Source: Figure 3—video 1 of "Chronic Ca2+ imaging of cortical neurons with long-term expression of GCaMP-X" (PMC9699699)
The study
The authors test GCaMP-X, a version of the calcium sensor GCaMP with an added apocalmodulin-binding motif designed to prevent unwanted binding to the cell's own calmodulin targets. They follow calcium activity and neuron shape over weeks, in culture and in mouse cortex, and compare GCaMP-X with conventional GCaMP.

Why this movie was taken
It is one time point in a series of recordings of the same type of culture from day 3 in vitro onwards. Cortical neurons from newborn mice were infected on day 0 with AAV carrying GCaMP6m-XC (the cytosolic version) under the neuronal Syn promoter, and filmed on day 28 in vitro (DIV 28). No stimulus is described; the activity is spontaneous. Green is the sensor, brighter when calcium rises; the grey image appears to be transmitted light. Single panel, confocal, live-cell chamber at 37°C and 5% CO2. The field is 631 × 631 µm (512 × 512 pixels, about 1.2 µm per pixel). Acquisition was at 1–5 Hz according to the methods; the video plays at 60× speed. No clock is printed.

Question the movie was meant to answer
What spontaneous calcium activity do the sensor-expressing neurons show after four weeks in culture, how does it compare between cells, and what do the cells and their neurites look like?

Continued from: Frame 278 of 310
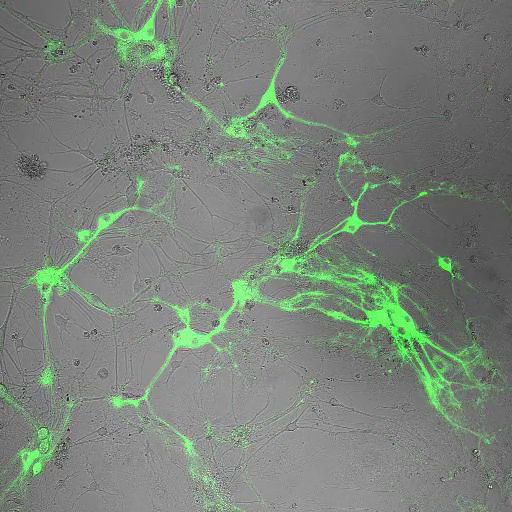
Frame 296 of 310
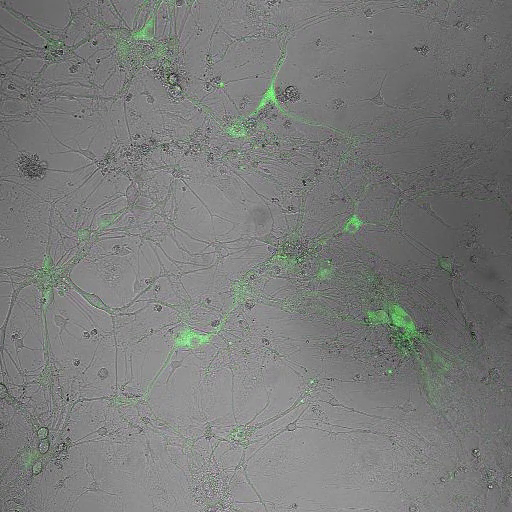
The network completes its burst, clears it within about six to nine frames and then recovers slowly, without another full burst. Three frames in, the mesh is already dark while the star-shaped cell and the cell below the dense cluster, only part filled before, hold clear somatic calcium. Their somata therefore load late and outlast the fine neurites around them, probably through later spiking or slower filling. Both are nearly dark three frames on, so joining late does not mean clearing late.

As the last somata clear, a faint event lights the mesh and dense cluster for a single frame, and the upper clump brightens one frame later. The left groups and the patch stay quiet, and no burst follows. This partial activation passes from the mesh to the upper clump yet fails to ignite the network, as expected if synapses are still depressed or potassium currents still active.

The three-process neuron is again among the slowest to clear, keeping calcium in its soma and proximal dendrites. The multipolar soma and dense cluster reach their low point early in the rest, then brighten slightly together. This gradual recovery again fits a post-burst dip, probably from relaxing potassium currents, with sparse firing still possible. The polygonal neuron keeps its dim nucleus.

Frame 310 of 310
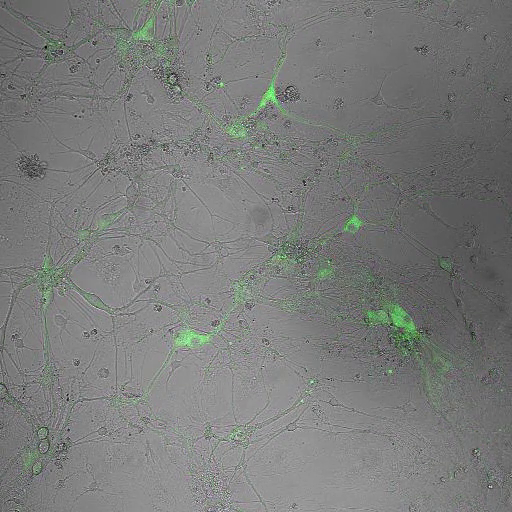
The network fires one last full burst within two frames of a quiet baseline, then clears most of its calcium in about seven frames. The left and lower-left groups, the multipolar neuron, the patch below it and the mesh light first, and the upper clump joins strongly one frame later. At that point the star-shaped cell is not yet distinct and the three-process neuron's upper dendrite is still dim. One frame later both are strongly filled, and they stay so as the mesh fades, so the star-shaped cell's late joining recurs, probably through weaker input or later spiking. It is nearly dark three frames after that, while the dense cluster, multipolar, polygonal and three-process somata still hold calcium, confirming that late joiners need not clear late.

Nuclei stay dimmer in the cell below the cluster and in several cluster somata, as expected of a cytosolic sensor. At four weeks these neurons still burst together, with cell-specific timing and clearance, and their dendrites refill along the same continuous paths. That fits healthy expression, but without a conventional GCaMP culture this movie cannot credit the added motif.

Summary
The neurons form a recurrent network that, without any described stimulus, repeatedly fires together and then falls quiet, about 19 times in the recording. Calcium typically fills thin neurites, somata and long dendrites within about three frames, a speed suggesting synaptic recruitment. It usually clears over five to nine frames, neurites first and somata last. The 310 frames represent roughly 1–5 minutes at the stated 1–5 Hz, but 60× playback at ordinary video rates would imply seconds per frame, so I give times in frames.

Bursts recur irregularly, 7 to 34 frames apart. Some reignite before clearing (frames 19–23, 98–105, 122–130, 259–267), others follow rests, and the longest pause lasts about 24 frames (221–245). Faint partial events at 178, 228 and 288–289 light the upper clump and the mesh or dense cluster; at 228 and 288–289 no burst follows. Synaptic depression and calcium-activated potassium currents probably end bursts and set the pauses; neither was measured. Several bursts start in lower groups (18, 97, 122, 258) and reach the upper ones within a few frames, others light several sites almost together, so I cannot name a fixed starter. Multiple initiation zones are known from other cortical cultures (PMC6554329). From frame 1 to 310, the resting pattern and visible processes stay essentially unchanged.

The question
The movie partly answers it. Sensor-bearing neurons show spontaneous, largely synchronous bursts separated by quiet periods (compare frames 1, 75, 216 and 310). Cells differ in onset, strength and clearance: the three-process neuron often joins late and clears slowly, fills at once at 38 and 267, and responds weakly at 180–182 and 259–262. The group beside the lower patch, with its beaded process, joins only some bursts (for example 39, 100 and 167). Frame 148 shows neurites lit while most somata remain near rest. Peak frames reveal smooth, continuous dendrites, and dim nuclei persist to the end, fitting a cytosolic sensor; conventional GCaMP6f reached a nuclear-to-cytosolic ratio near 1 by three weeks in cultured cortical neurons (PMC5904127). Debris indicates some unhealthy material, whose cause is unknown. Bright somata clip at the display ceiling, so peak sizes cannot be compared and slow clearance may partly reflect high sensor level. Fine axons and unlabelled cells escape assessment, and single spikes could be missed. In the companion DIV 28 recording of conventional GCaMP6m, processes look granular and overall signal varies by only about a tenth, but one field per sensor cannot prove a GCaMP-X benefit.

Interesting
1. The network sometimes reignites before it has cleared its calcium (frames 19–23, 98–105, 122–130, 259–267). Residual calcium might boost transmitter release before depression is complete; a model of disinhibited cortical cultures needs facilitation plus depression and slower adaptation to give such series (PMC3795681). I am confident of the reignition, less so of the mechanism. Faster imaging with multielectrode recording, plus EGTA-AM to buffer residual calcium, would test it.

2. The three-process neuron and upper clump respond weakly in one burst (259–262) but strongly and at once in the next (267), suggesting that recruitment depends on recent history or starting site. I am confident of the variability, moderately of history dependence. Patch recording synaptic currents and potassium conductance during imaging, with bursts evoked from different sites, could separate these.

3. Baseline calcium rises together in separate cells during long rests (80–96, 221–245, again before 296) while cell-free areas do not change. It may recover from a post-burst undershoot, or reflect sparse firing. I am fairly sure of the rise, about a fifth on the display scale over 221–245, and unsure of the cause. Voltage recording, with TTX applied during rests and potassium-channel blockers, would distinguish them.

